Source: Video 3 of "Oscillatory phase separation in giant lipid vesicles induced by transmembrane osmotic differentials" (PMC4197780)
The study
The authors make giant unilamellar vesicles (GUVs, about 5–50 µm) from a mixture of lipids, load them with sugar or another osmolyte, place them in a more dilute bath, and follow the membrane by wide-field deconvolution fluorescence microscopy. There are no cells. Water crosses the membrane readily; the solute crosses it far more slowly.

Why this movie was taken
It follows a group of vesicles together in one field. They are made of POPC, sphingomyelin and cholesterol (1:1:1), contain 200 mM sucrose, and were diluted in MilliQ (deionized) water at 25°C. The membrane carries 0.5 mol% Rho-DPPE (white), a dye that prefers the liquid-disordered phase (rich in POPC) over the liquid-ordered phase (rich in sphingomyelin and cholesterol). Each frame is a projection of a Z-stack through the bottom hemispheres, so rims and lower surfaces appear together. Single panel; scale bar 15 µm. No clock is printed and the frame interval is not stated.

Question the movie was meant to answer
How do the dye distribution in the membrane and the vesicles' size and shape behave over time in a hypotonic bath, and how do vesicles in the same field compare?

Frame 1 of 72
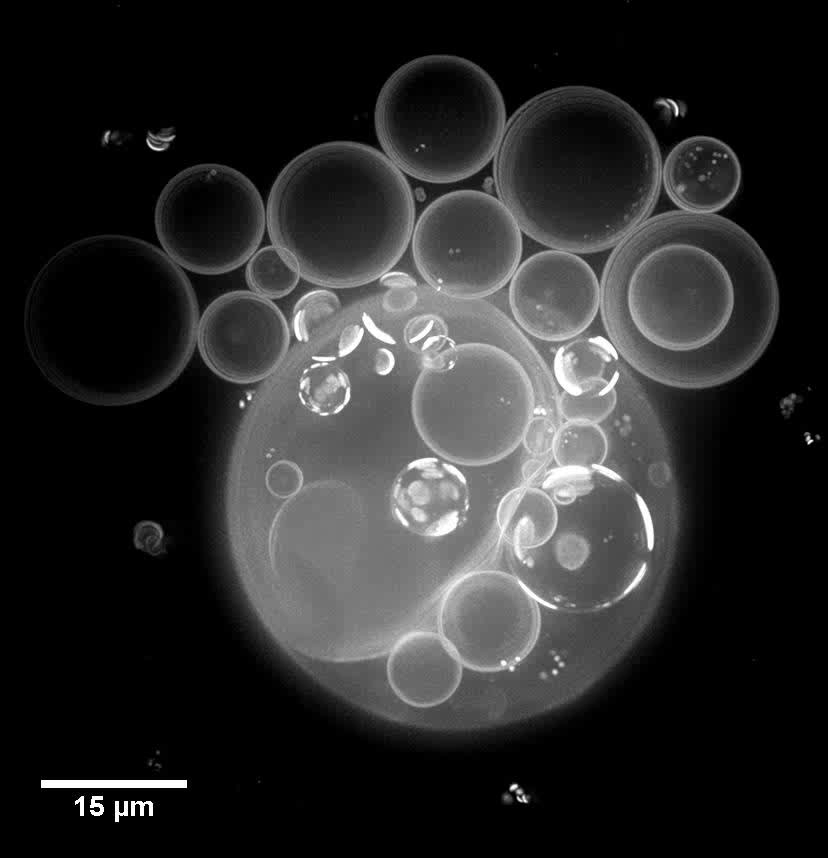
These vesicles are closed lipid bilayers filled with sucrose, with no cytoskeleton or pumps, so their only responses are physical. Water enters down the osmotic gradient while sucrose stays behind. At full strength, 200 mM corresponds to roughly 5 atm, yet bilayers generally rupture after only a few percent of area stretch. In other work, swollen vesicles relieve tension through brief pores that leak solute and then reseal. The experiment asks whether such tension changes also reorganise the lipids, with Rho-DPPE reporting where the disordered, POPC-rich phase lies.

The vesicles are already round and smooth-rimmed, which fits inflated membranes but does not measure tension. Most carry dye evenly at this resolution, so their lipids are either mixed or separated into domains too small to see. Several, mainly within the outline of the roughly 45 µm vesicle, instead show bright disordered patches in a dim, presumably ordered membrane; the patches' rounded outlines suggest two fluid phases with line tension at their boundary.

Neighbours therefore differ at the same temperature, perhaps through composition, tension or stage of response. Vesicles that are truly enclosed would face their host's lumen rather than the bath, though the projection cannot always separate enclosed from overlapping ones. One frame cannot show whether either state is stable.

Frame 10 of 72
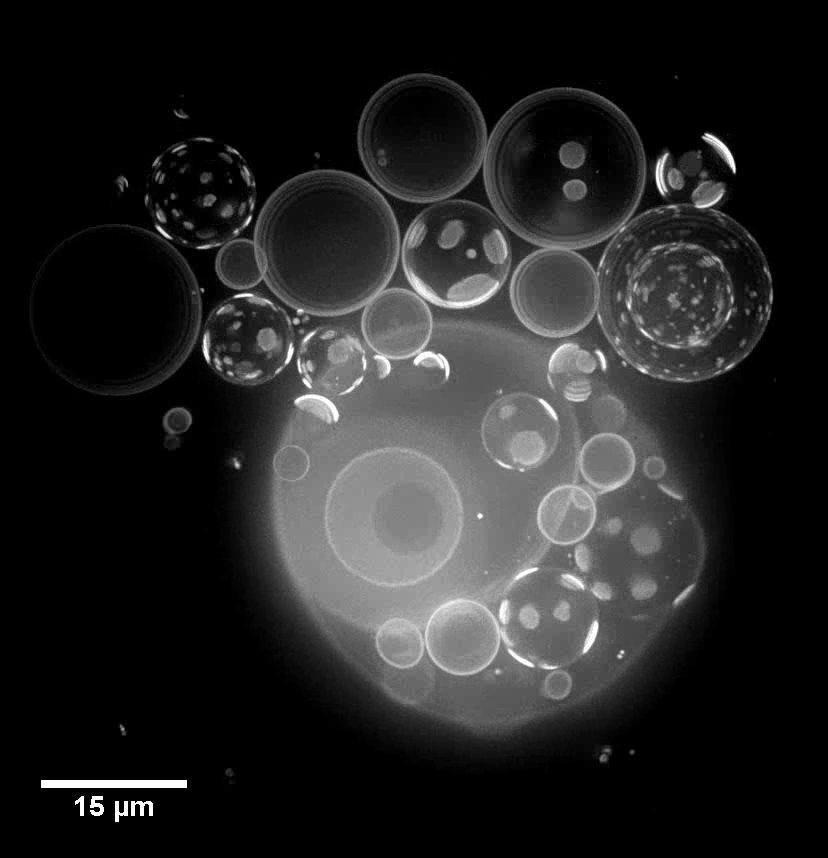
Individual vesicles are switching between mixed and phase-separated membranes, each on its own schedule, so the contrast between neighbours mainly reflects stage, not fixed differences in composition. In the topmost vesicle, POPC-rich patches, bright with Rho-DPPE, appeared as fine specks, grew fewer and larger, then vanished; this fits domains nucleating and merging under line tension before the lipids remixed. The inner nested vesicle did the same, and a vesicle beside that pair patched and cleared twice, so the change is reversible and repeats. A large deep membrane within the host's outline also patched briefly and was even again by frame 4.

Remixing is abrupt and comes with shrinkage. The large upper-right vesicle swelled by about 1% while still even, separated, then went from patched to an even rim between consecutive stacks as its diameter fell about 2%, from 16.8 to 16.4 µm. Its two remaining discs may be lower slices caught before it finished.

Probably swelling raises tension and favours separation, then a brief pore leaks sucrose, relaxes the membrane and lets it remix. No pore is visible. Light-driven lipid oxidation could promote domains but would not readily explain repeated remixing. The nested pair's outer and inner membranes are now both finely patched.

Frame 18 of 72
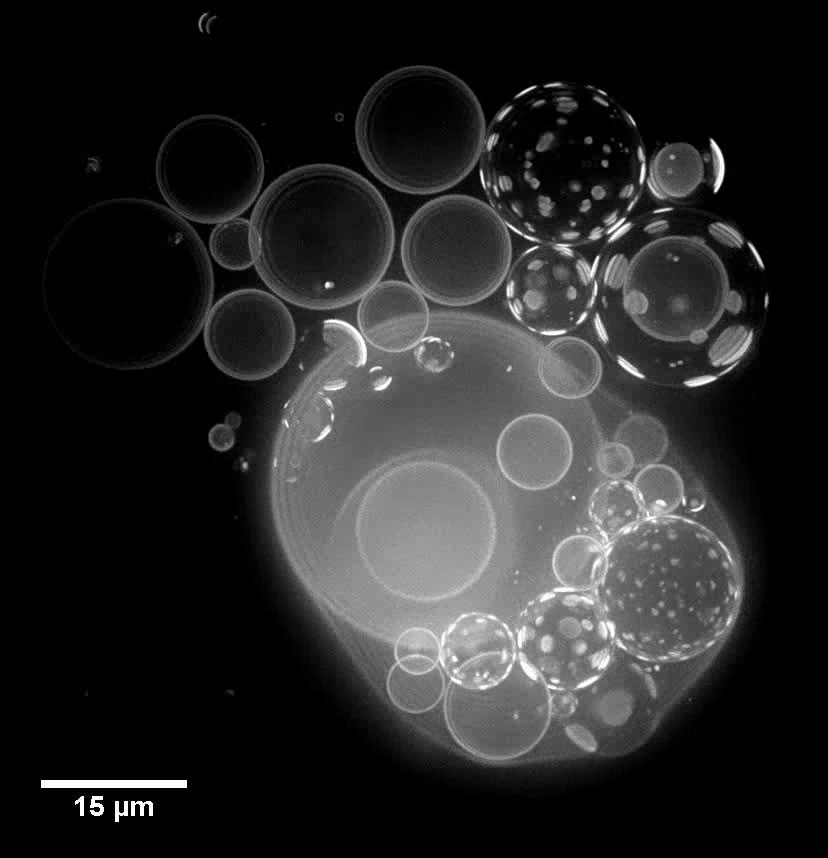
Each vesicle is running its own repeating cycle of slow lipid separation and rapid remixing. The innermost large vesicle in the bright host ran a whole one: many fine POPC-rich specks, fewer and larger patches one stack later, then an even rim with faint Rho-DPPE clouds. One low in the host's outline nucleated, merged its patches into a few large discs over several stacks, then cleared in a last step that probably spans more time. The topmost vesicle also separated and cleared. Separation always restarts as many small specks, so the membrane probably remixes thoroughly and keeps no memory of its old domains. The large upper-right vesicle lost its two leftover discs, supporting the idea that it was caught while remixing, and is now patched again.

In the nested pair, the outer membrane coarsened while the inner one remixed. Such independence argues against a field-wide trigger such as temperature and suits a private clock: water entry rebuilds tension until a pore vents it. Size supports this. The upper-right vesicle regained about 1.4% in diameter while even, before patches returned, and the outer nested one swelled about 1%. The large upper-left vesicle shrank nearly 2% in the last step without a patched stage being caught. Pores remain inferred.

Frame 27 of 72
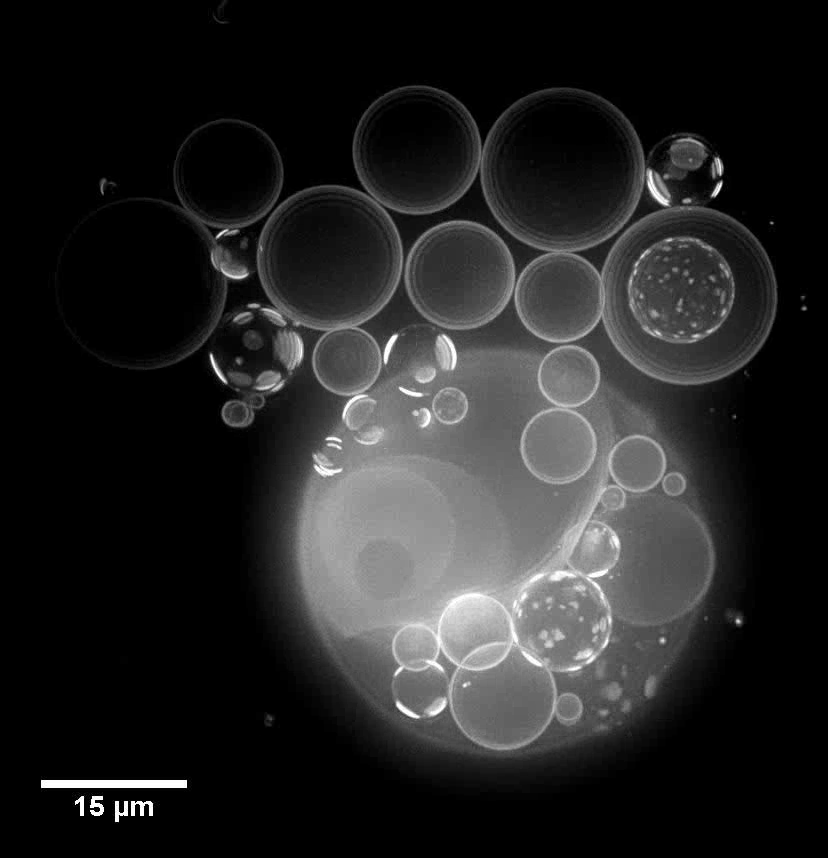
The nested pair has swapped states, showing that each membrane follows its own driving force. The outer vesicle remixed early, shrinking about 2% in diameter (18.2 to 17.8 µm), and stayed even; the inner one, now clearly even without overlapping patches, later broke into fine POPC-rich specks. Since the inner vesicle faces only its host's lumen, swelling or venting by the outer one would dilute that lumen and steepen the inner gradient, a plausible but untested link.

The innermost large vesicle in the bright host ran a second cycle: specks, three stacks of coarsening, then a sudden even membrane. The vesicle low in the host remixed, stayed even for several stacks, then separated again. An even membrane is therefore a stage of the cycle, probably while water entry rebuilds tension. Cycle lengths differ: the topmost vesicle cleared within a few stacks, while several small ones kept large patches and some upper-left vesicles stayed even.

The large upper-right vesicle's discs smeared as it evened and its diameter fell about 1.7%, then slowly rose again, so shrinkage again accompanied remixing. The host's outline became rounder and narrower, through volume loss or rearrangement. No pore is visible.

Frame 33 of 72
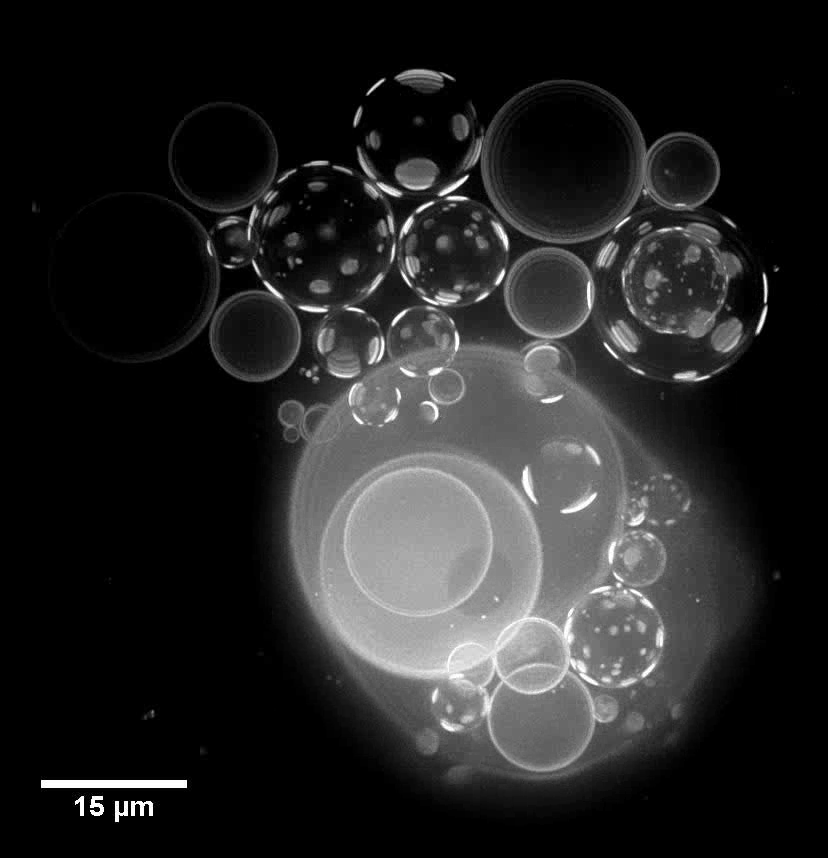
Most of the vesicles that stayed even in the last interval have now separated, so their evenness was a waiting stage rather than a fixed difference in composition. The large upper-right vesicle ran a whole cycle: fine POPC-rich specks, several stacks of coarsening, then an even membrane again. A smaller vesicle at the upper left did the same. The topmost vesicle and the outer nested one nucleated later and coarsened into a few large discs.

The last step probably spans more time than the earlier ones. Two upper vesicles went from even to sizeable patches without a speck stage being caught, and the vesicle low in the host went from a few large discs to many small ones, implying an unseen remixing. The burst of changes is therefore weak evidence for a shared trigger.

Both nested membranes are now patched, so they do not strictly alternate. The upper-right vesicle swelled about 1% as its patches coarsened and was about 1.4% narrower once even (16.7 to 16.5 µm), again linking remixing to volume loss; the pore itself remains inferred. The faint far-left vesicle and the deep vesicles in the host stayed even.

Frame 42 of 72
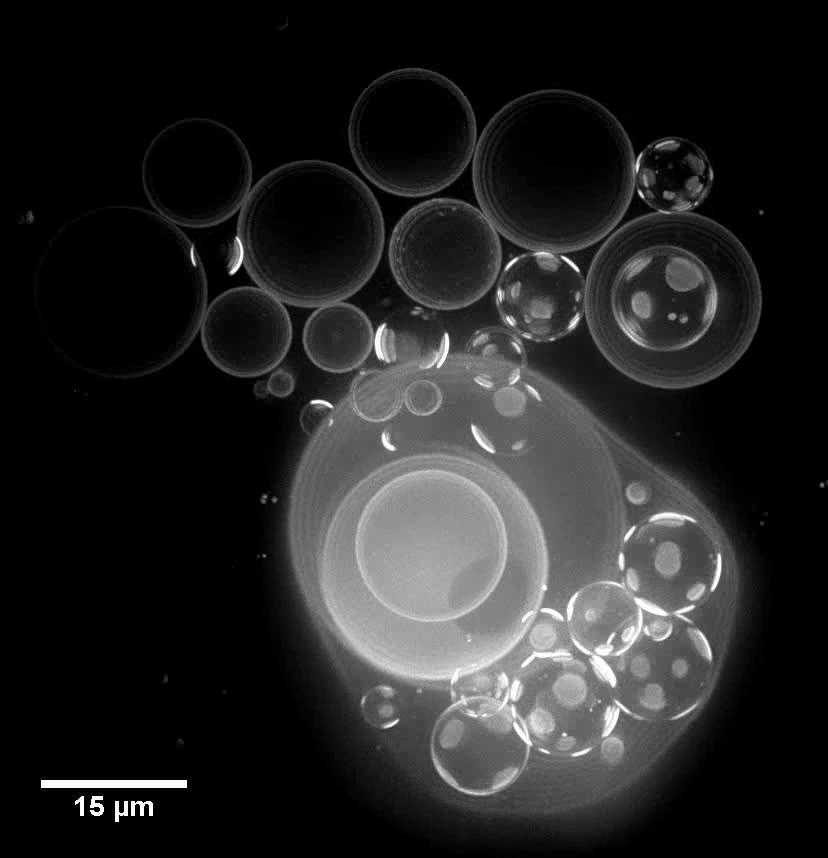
Several vesicles have now run whole cycles, and remixing itself is caught partway. The topmost vesicle cleared its large discs, stayed even for at least two stacks, separated into fine POPC-rich specks, coarsened and cleared again. The large upper-right vesicle also separated and remixed, while two small vesicles near it were only nucleating. The staggered timing again favours private clocks.

In the nested pair, the outer membrane first showed an evened rim above surviving lower discs, then was wholly even by the next stack. The inner one now has that intermediate look, having coarsened from specks to a few discs. The large upper-left vesicle held only blurred smears before it evened. Smearing suggests domains dissolve as line tension falls, as expected if a pore relaxed the membrane, though motion within a stack could also blur them.

The rims that evened had also shrunk. The upper-right, outer nested and upper-left vesicles each lost about 1–2% in diameter as their rims cleared, at different stacks, so venting is well supported although no pore is seen. The bright host and its two large enclosed vesicles stayed even; the innermost separated earlier, so its evenness is probably a long wait rather than the lack of a gradient.

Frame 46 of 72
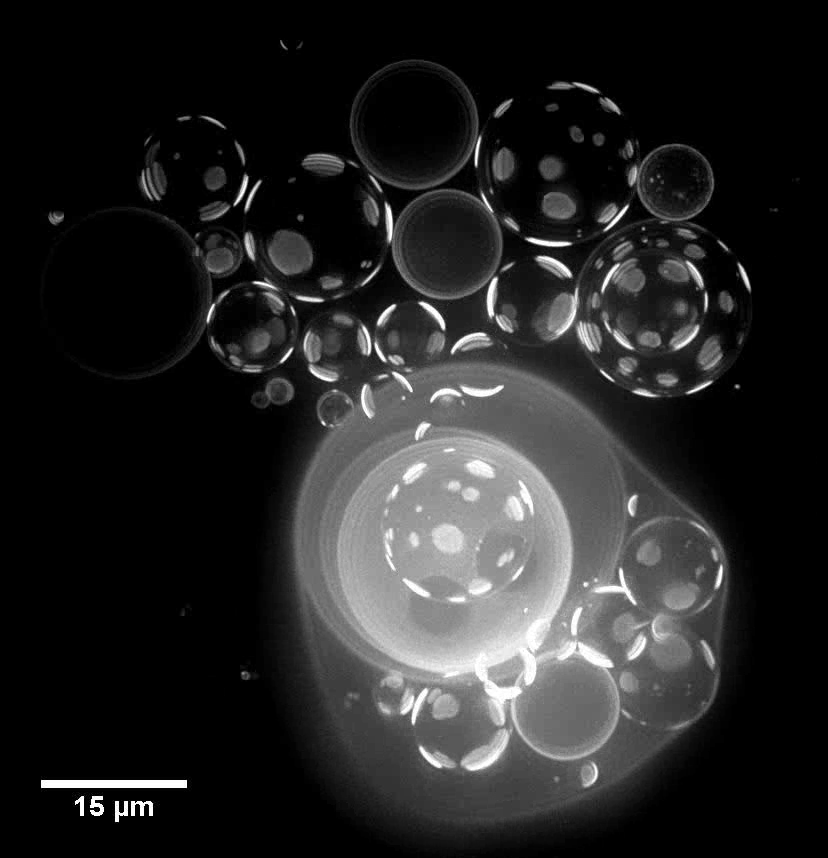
The innermost large vesicle in the bright host has separated again after its longest even spell so far. It split into POPC-rich patches that are already merging into fewer, larger ones, while the membrane around it carries only two dim rounded areas. The wait was longer than between its earlier cycles, perhaps because its surroundings are now more dilute in some places than others or because its own sucrose has run down.

The smaller vesicles low in the host's outline evened within two stacks, then were patched again. A shared lumen could align their clocks, but one has since remixed alone, so chance overlap is as likely. In the upper group, a central vesicle ran through specks, coarsening and clearing. The inner nested vesicle finished remixing, and both nested membranes are now patched.

Many vesicles jumped from even to sizeable patches in one step, which probably spans more time, so this burst is weak evidence for synchrony. The topmost and far-left vesicles stayed even. The three large upper vesicles that separated (upper-right, upper-left and outer nested) had grown about 1% in diameter first or in the same step, the swelling half of the cycle.

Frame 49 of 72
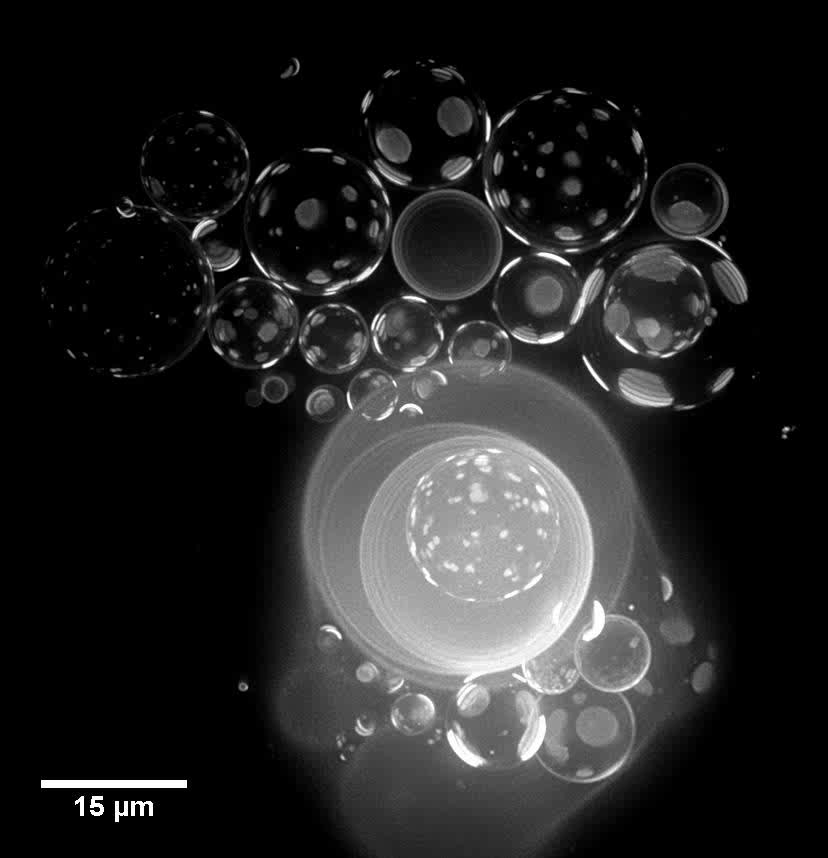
The innermost large vesicle coarsened its POPC-rich patches slowly over three stacks, then reappeared with many small ones. Merging cannot reverse, so it probably remixed unseen and began a new cycle during a final step that likely spans more time. The large upper-right vesicle did the same, and here the remixing was caught starting: one stack earlier its rim had begun to even above large lower discs and its diameter had dropped about 1.7%.

The large upper-left vesicle, several small upper ones and one low in the host became even at different stacks, then patched again in that long step. The upper-left one shrank about 1.8% as its rim cleared. One vesicle at the host's edge kept a large lower disc under a newly even rim, again catching dissolution partway. The far-left vesicle, even in recent intervals, now bears fine specks, so its evenness looks like a long wait rather than inability to separate.

The dim round areas in the membrane around the innermost vesicle are now gone; they were perhaps ordered domains in a mostly disordered bilayer, or places where it touched another surface.

The outer nested membrane coarsened to a few large discs. Shrinkage thus keeps accompanying remixing, but no pore is seen.

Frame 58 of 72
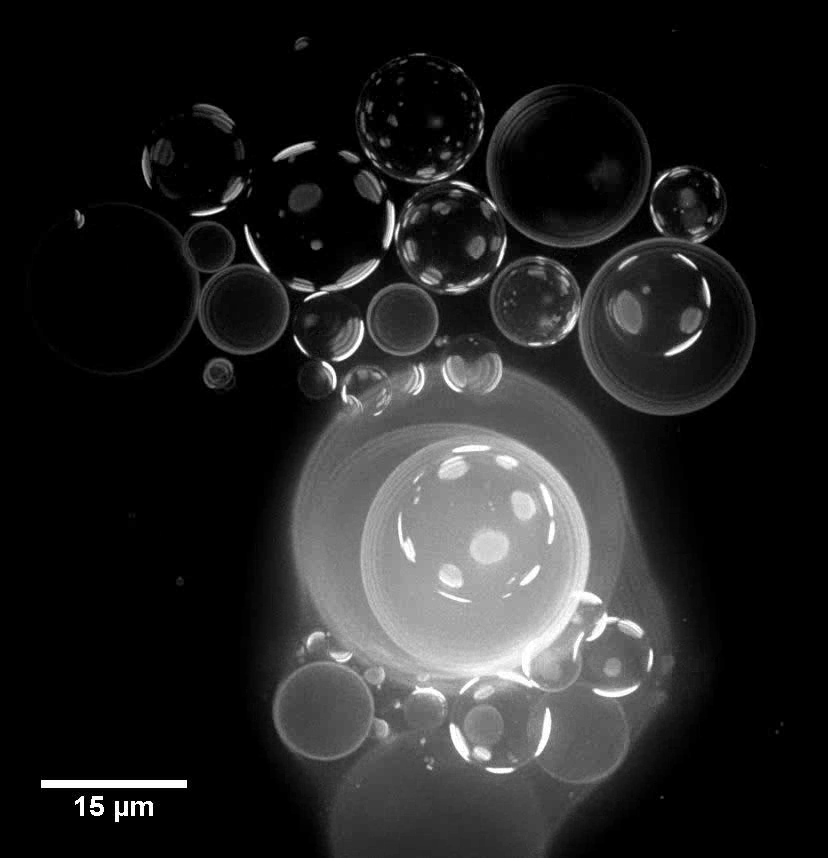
Remixing does not always erase the old pattern, as a vesicle just left of the nested pair shows. Its POPC-rich patches merged into one dominant disc, which dissolved into a diffuse Rho-DPPE gradient, and new specks then formed mainly on that same side. My earlier claim that membranes keep no memory therefore fails here: tension probably returned before lateral diffusion levelled the composition.

Remixing does not need completed coarsening either. The far-left vesicle cleared while still finely speckled and stayed even, whereas the innermost large vesicle has only coarsened, from many patches to a few. Some outside event such as pore opening, rather than domain size, probably sets the end.

Two touching vesicles low in the host evened and re-speckled together, but only one has cleared again, so their clocks are not locked. The topmost vesicle cleared and renucleated; the outer nested membrane evened, about 1–2% narrower, while the inner stayed patched. The large upper-right vesicle kept its patches while swelling by about 1% to 16.8 µm, then evened in the last step and fell to 16.5 µm, a loss of nearly 2%. That matches venting at the moment of remixing, though the pore is still inferred.

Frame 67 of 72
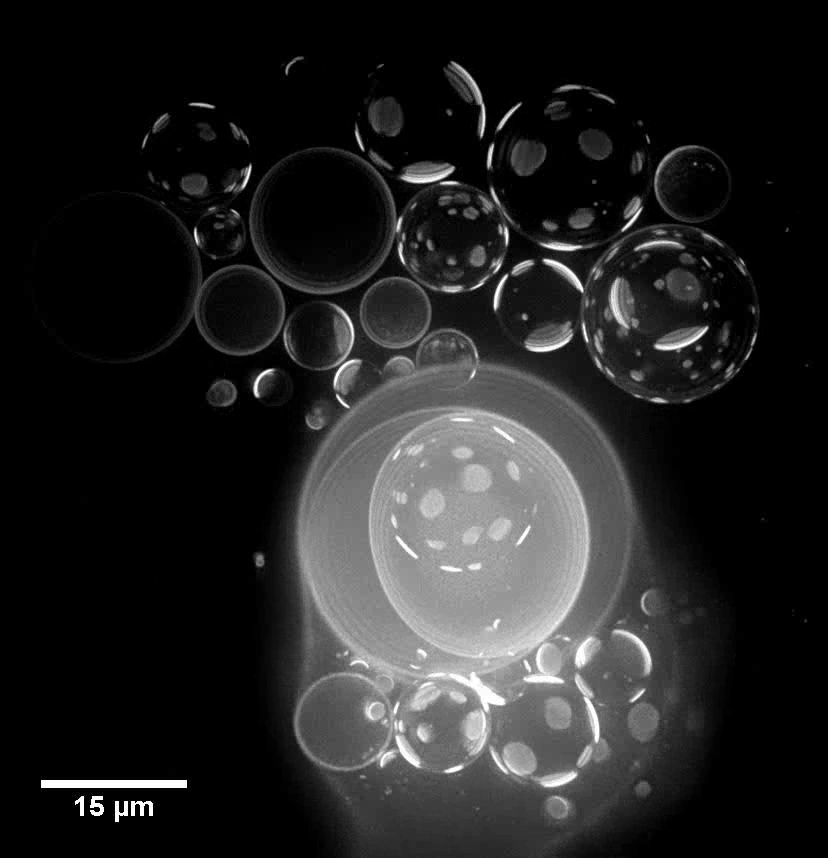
The innermost large vesicle completed a cycle, supporting the remixing I had inferred from its earlier jump to many small patches. Its few POPC-rich discs gave way to an even membrane with one diffuse Rho-DPPE cloud. This cloud spread out before fine specks appeared and began merging, so here lateral diffusion had time to level the composition.

The membrane around it, even throughout, changed from round to egg-shaped, with the innermost vesicle near its narrower end. A membrane that departs from a sphere has spare area and is probably slack, which supports linking low tension to mixing. Volume loss or crowding could cause this.

Most upper vesicles continued on separate clocks. A small central one went from even through specks to two large discs, then cleared; the large upper-left one cleared, re-speckled and cleared again while still in small patches; the topmost only coarsened. The outer nested membrane swelled slightly and separated while its inner partner kept large discs. The upper-left vesicle lost about 1% in diameter with its clearing from large discs, and the upper-right one slowly widened from even to patched, so size again rose with waiting and fell with remixing; pores remain inferred.

